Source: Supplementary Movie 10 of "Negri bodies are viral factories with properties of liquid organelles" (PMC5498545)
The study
The authors infect cultured cells with rabies virus and film the cytoplasmic inclusions that form, called Negri bodies, and smaller viral dots. They study the inclusions' physical nature and test what the cytoskeleton does in their behaviour.

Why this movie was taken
It is part of the live imaging of viral structures and the cytoskeleton. BSR cells (a clone of BHK-21 hamster kidney cells) were co-infected with a recombinant rabies virus whose P protein is fused to mCherry (red) and a modified baculovirus encoding human tubulin-GFP (green, labels microtubules). No drug is mentioned for this movie. The authors call the larger red inclusions Negri bodies and take the small red dots to be probable viral ribonucleoproteins (RNPs). Single merged view, epifluorescence, 63× objective, 37 °C, deconvolved, after 16 h of infection. The related figure shows images 2.5 s apart; the movie's own frame interval is not confirmed. No clock or scale bar is visible in the first and last frames.

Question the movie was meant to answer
Where are the red viral structures relative to the green microtubules over time, and how, if at all, do their positions change?

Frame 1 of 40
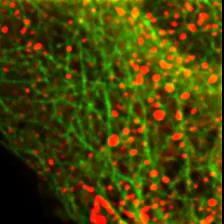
At this late stage of infection, the hamster kidney cell is packed with rabies virus structures lying in a dense microtubule network. P-mCherry marks the viral phosphoprotein, the polymerase cofactor that also binds nucleoprotein. It therefore reports both Negri bodies, known from other work as sites of viral RNA synthesis, and small dots, which the authors take to be RNPs: genomes coated in nucleoprotein and carrying P and polymerase. Tubulin-GFP marks the microtubules, along which dynein and kinesin motors normally haul cargo too large to diffuse far through crowded cytoplasm. With no drug mentioned, the movie can test whether viral structures travel along these tracks or merely sit among them.

The infection is well established: a few large, nearly round Negri bodies sit among many intermediate inclusions and faint dots reaching the thin cell margin. The roundness would fit a liquid-like body shaped by surface tension, though one frame cannot prove it, and a few elongated or angular P-rich masses near the margin depart from it, perhaps as clustered or deformed inclusions. One large Negri body abuts a long microtubule bundle, and several smaller structures lie along filaments. In so dense a network, and with out-of-focus light in epifluorescence, some contacts must be coincidental; only joint movement along a filament would argue for transport.

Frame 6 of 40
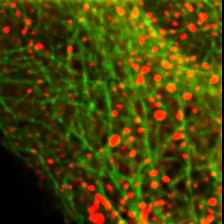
Two kinds of viral structure are now behaving differently: the largest Negri bodies hold their places in the microtubule network, while some small P-rich bodies and dots change position. The large Negri body beside the long bundle stays against it, as would be expected if its size and the surrounding filaments restrict its diffusion; this persistence does not show that it is tethered.

The best candidate for transport is a small body near a filament on the inner side of the thin margin. It holds still for several frames, then vanishes from its site in the latest one, just as a P-mCherry streak appears along the filament, below the next body. A fast, motor-driven run smeared during exposure would explain this, but loss of focus and a different dot remain possible.

Near the edge, a rod-like inclusion resolves into two rounder bodies, and the angular mass beside it reshapes. That supports deformable or clustered inclusions, though neighbours drifting apart could look like division.

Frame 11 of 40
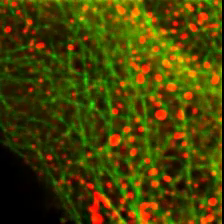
Rabies inclusions are remodelling by contact here, while the largest Negri bodies again keep their places in the microtubule network. Deep to the margin, a round body lying against a microtubule bundle joins the neighbouring irregular mass by frame 8. An elongated body then bridges onto the free side, and by frame 11 the three form one continuous hook. Liquid-like bodies would go on to round up; this one has not, so incomplete fusion, clustering and overlap all remain possible. Further inside, a teardrop-shaped inclusion becomes rounder, which fits surface tension better.

The streak along the filament is gone, and a dot now sits just beyond the body it lay under, about six dot widths from the emptied site. It stays there for four frames, creeps back toward that body and fades against it by frame 11. So long a run within two frames along a visible filament, followed by a pause, favours a motor over diffusion, although the dot's identity is inferred from timing and place.

Some microtubules rearrange while nearby dots barely move, so lying near a filament does not mean being carried by it. Dots at the thin margin shift together, more like local cytoplasmic movement.

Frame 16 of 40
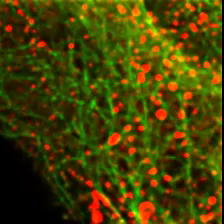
A small viral particle now appears to run back along the filament it had left. The dot that had faded against the body on that filament gives way to a faint dot on the body's other side in frame 12, and in frame 13 a dot sits at the original resting site, about three to four dot widths further on; a frame later it is gone. An out-and-back trip on one track fits opposing motors such as dynein and kinesin, although the returning dot is dimmer than the one that left, so it may be a different particle or partly out of focus.

The hook-shaped inclusion near the lower margin behaves like a viscous liquid. Its free arm curls back and meets the body over about two frames, then the outline rounds into a ring whose dim centre, probably trapped cytoplasm, shrinks to about half its first size. This favours incomplete fusion, although overlap in depth is not excluded.

The large Negri body beside the long bundle stretches into an oval along an oblique microtubule bundle without leaving its place or growing. Filaments may be squeezing or pulling a soft body.

The thin cell edge draws inward, fastest from frame 14, and nearby dots and filaments shift with it, so that motion is probably cytoplasmic movement.

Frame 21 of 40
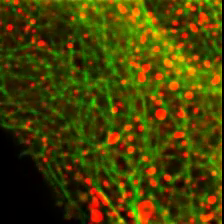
A small viral dot now engages a microtubule and passes an inclusion on it. The dot, which had been drifting beside the filament, comes onto it by frame 17, creeps along it and vanishes beside a larger body in frame 20, just as signal appears on the same filament past that body. The body does not brighten lastingly, so passing fits better than merging. One frame later the oval Negri body further along gains a corner exactly where this filament meets it. The particle has probably arrived there and overlaps the oval, which explains the corner and the brief loss of its elongated shape better than microtubules pressing on a soft body; the dot cannot be followed through the overlaps.

The ringed inclusion stops changing: its dim centre keeps about the same size through this interval, and its outer edge turns somewhat angular beside a thick microtubule bundle. A sealed pocket of cytoplasm has no way out of a liquid body, so closure need not continue. In the angular mass nearby, one arm resolves into a row of rounder bodies while the other stays rod-like along a filament.

The thin edge retracts more slowly, leaving a small tubulin-containing spike, and marginal dots shift inward together, so cell movement explains most of their displacement.

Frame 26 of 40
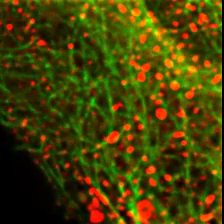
One small P-rich dot now moves independently of its surroundings and can be followed throughout. From below the large Negri body beside the bundle, it shifts toward the margin by about one to two of its own widths, while dots on the nearby oblique bundle hardly move. Its course roughly parallels that bundle, but no filament clearly underlies it, so slow diffusion remains as plausible as motor transport.

The oval Negri body regains its smooth outline as the corner resolves into a separate dot, which lingers at its flank and slides toward its outer end. This supports an arriving particle that is held or paused at the surface without entering the inclusion, though budding of viral material from the oval is not excluded.

At a nearby filament, two small inclusions become joined without rounding, probably early fusion or clustering. The ringed inclusion keeps a dim centre of unchanged size, as expected if the cytoplasm inside is sealed in.

The margin barely retracts now; its dots and filaments shift together, fitting cytoplasmic movement.

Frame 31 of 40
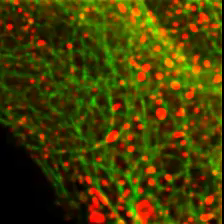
A small P-rich structure now moves along a microtubule away from the oval Negri body. The dot at the oval's flank slides back toward its inner side over two frames, then disappears in the very frame when faint signal appears on the curved filament just off that side. One frame later an elongated spot lies further along the filament, between the oval and the paired inclusion, about three dot widths from the flank in all. Nearby dots barely move, so cell movement does not explain it. A motor-driven run, smeared during exposure, by the dot that had lingered at the flank is the likeliest reading; release of material from the oval is still possible because the handover falls between two frames.

The paired inclusion on that filament loses its notch and becomes one compact, elongated body. This favours early fusion over simple clustering. The ringed inclusion keeps a dim centre of constant size, so the pocket looks stable rather than slowly closing.

The oval and the other largest Negri bodies stay in place, while the tubulin-containing spike at the margin shortens.

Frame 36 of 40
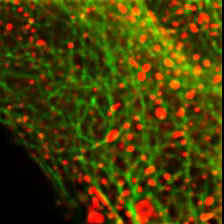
The spot that had set off along the curved filament can now be followed: within about two frames it reaches the paired inclusion at the far end, then stops and stays beside it. A fast directed run followed by a pause is what a motor-carried viral particle would do, so this strengthens the transport reading. The small dot remains distinguishable at the inclusion's end through the current frame, so it has docked or stalled there rather than clearly fused.

A second small dot, between the oval Negri body and the margin, holds still, then creeps and finally jumps about one width onto a neighbouring filament. Nearby dots barely shift, so local drift alone is unlikely, but a single step cannot separate motor capture from diffusion.

The largest Negri bodies keep their places and the ringed inclusion still has its dim centre. Mobility therefore remains confined mainly to small structures, while microtubules near the oval bend and rearrange without carrying it away.

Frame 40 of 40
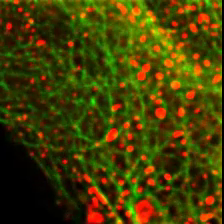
The viral particle that had paused beside the paired inclusion now leaves it and heads back along the same filament toward the oval Negri body. It creeps for about three frames, then steps roughly its own width in the last, opening a clear gap, while both inclusions barely move. Its earlier stop was therefore a pause, not stable docking or fusion. Reversal on one track fits cargo switching between opposing motors such as dynein and kinesin, though loosely held diffusion along the microtubule could also produce this slower return.

The second dot, which had stepped onto a filament nearer the margin, keeps going in roughly the same direction by about one more width while it dims. Continued movement over tubulin signal makes capture by the filament more likely than a single random step; the dimming probably means it is leaving focus. Another dot, on the filament at the oval's outer flank, hardly moves, so microtubule contact alone does not ensure transport.

The largest Negri bodies stay put to the end, and the ringed inclusion still keeps its dim centre. Overall, the movie supports intermittent, two-way transport of some small viral structures among large, deformable, nearly stationary inclusions, but without microtubule disruption it cannot prove dependence on these tracks.

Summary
Rabies virus maintains two populations of P-containing structures in this cell: large Negri bodies, known from other work as sites of viral RNA synthesis, and small dots, probably RNPs. Microtubules surround both, offering tracks for small cargo and a mesh that probably restrains large bodies.

Times are frame numbers; if the figure's 2.5 s interval applies, the movie lasts about 100 s. From frames 1 to 40 the largest Negri bodies kept their neighbourhoods, while one beside the long bundle became oval. One small dot left its site in frame 6, ran about six dot widths along a filament by frame 7, paused, and a dimmer dot was back at the site in frame 13. Between frames 7 and 15 three P-rich bodies joined, formed a hook and curled into a ring, whose dim centre shrank until about frame 16 and then kept its size. The thin cell edge retracted mainly between frames 13 and 18, carrying nearby dots with it. Another dot probably travelled along a filament to the oval by frame 21, lingered at its flank, ran back over frames 29 to 33, paused beside an inclusion, and was returning by frame 40.

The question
The movie answers this largely. Large Negri bodies lie among microtubules, often touching them, and stay nearly in place while deforming. Small dots lie on or between filaments; most move little, or shift with the cytoplasm. A few move independently along filaments, with fast runs, pauses and reversals (frames 5–13, 17–21, 29–40).

Size-dependent mobility and intermittent two-way transport of small structures are therefore well supported. That fits other work, in which rabies RNPs leave Negri bodies and cross the cytoplasm on microtubules [PMC9767369], and nocodazole abolishes nearly all fast runs of respiratory syncytial virus RNPs [PMC9262236]. Dependence on microtubules is not shown here: dots are inferred, not followed, through some overlaps, and this movie has no drug comparison. In the paper's separate nocodazole movie the longest displacements are shorter than in an untreated cell, but that compares one cell with one other.

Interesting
Contact does not always lead to fusion. Two rounded inclusions deep in the cell stay side by side throughout, while the hook closed into a ring whose pocket then persisted. In late infection Negri bodies become wrapped by membrane and lose their roundness [PMC9767369], so a membrane may separate the pair or line the pocket; different depths are also possible. Fast 3D imaging with a membrane marker could decide.

A P-rich rod in the angular mass near the margin stays elongated along a filament from frames 1 to 40, although its deep end separates around frame 7. P-rich material might wet or adhere to microtubules, or be held in shape by membrane. I am moderately sure of the alignment, unsure of adhesion. Super-resolution imaging and nocodazole, watching whether it rounds, would test this.

The Negri body by the long bundle goes from about 1.2 to 1.7 times longer than wide, aligned with oblique filaments, at nearly constant area. It is therefore stretched rather than enlarged by merging, and the corner at frame 21 was probably a visiting dot. Cytoskeletal force is a plausible cause, with moderate confidence; laser-cutting the adjacent bundle should let a squeezed body round up.

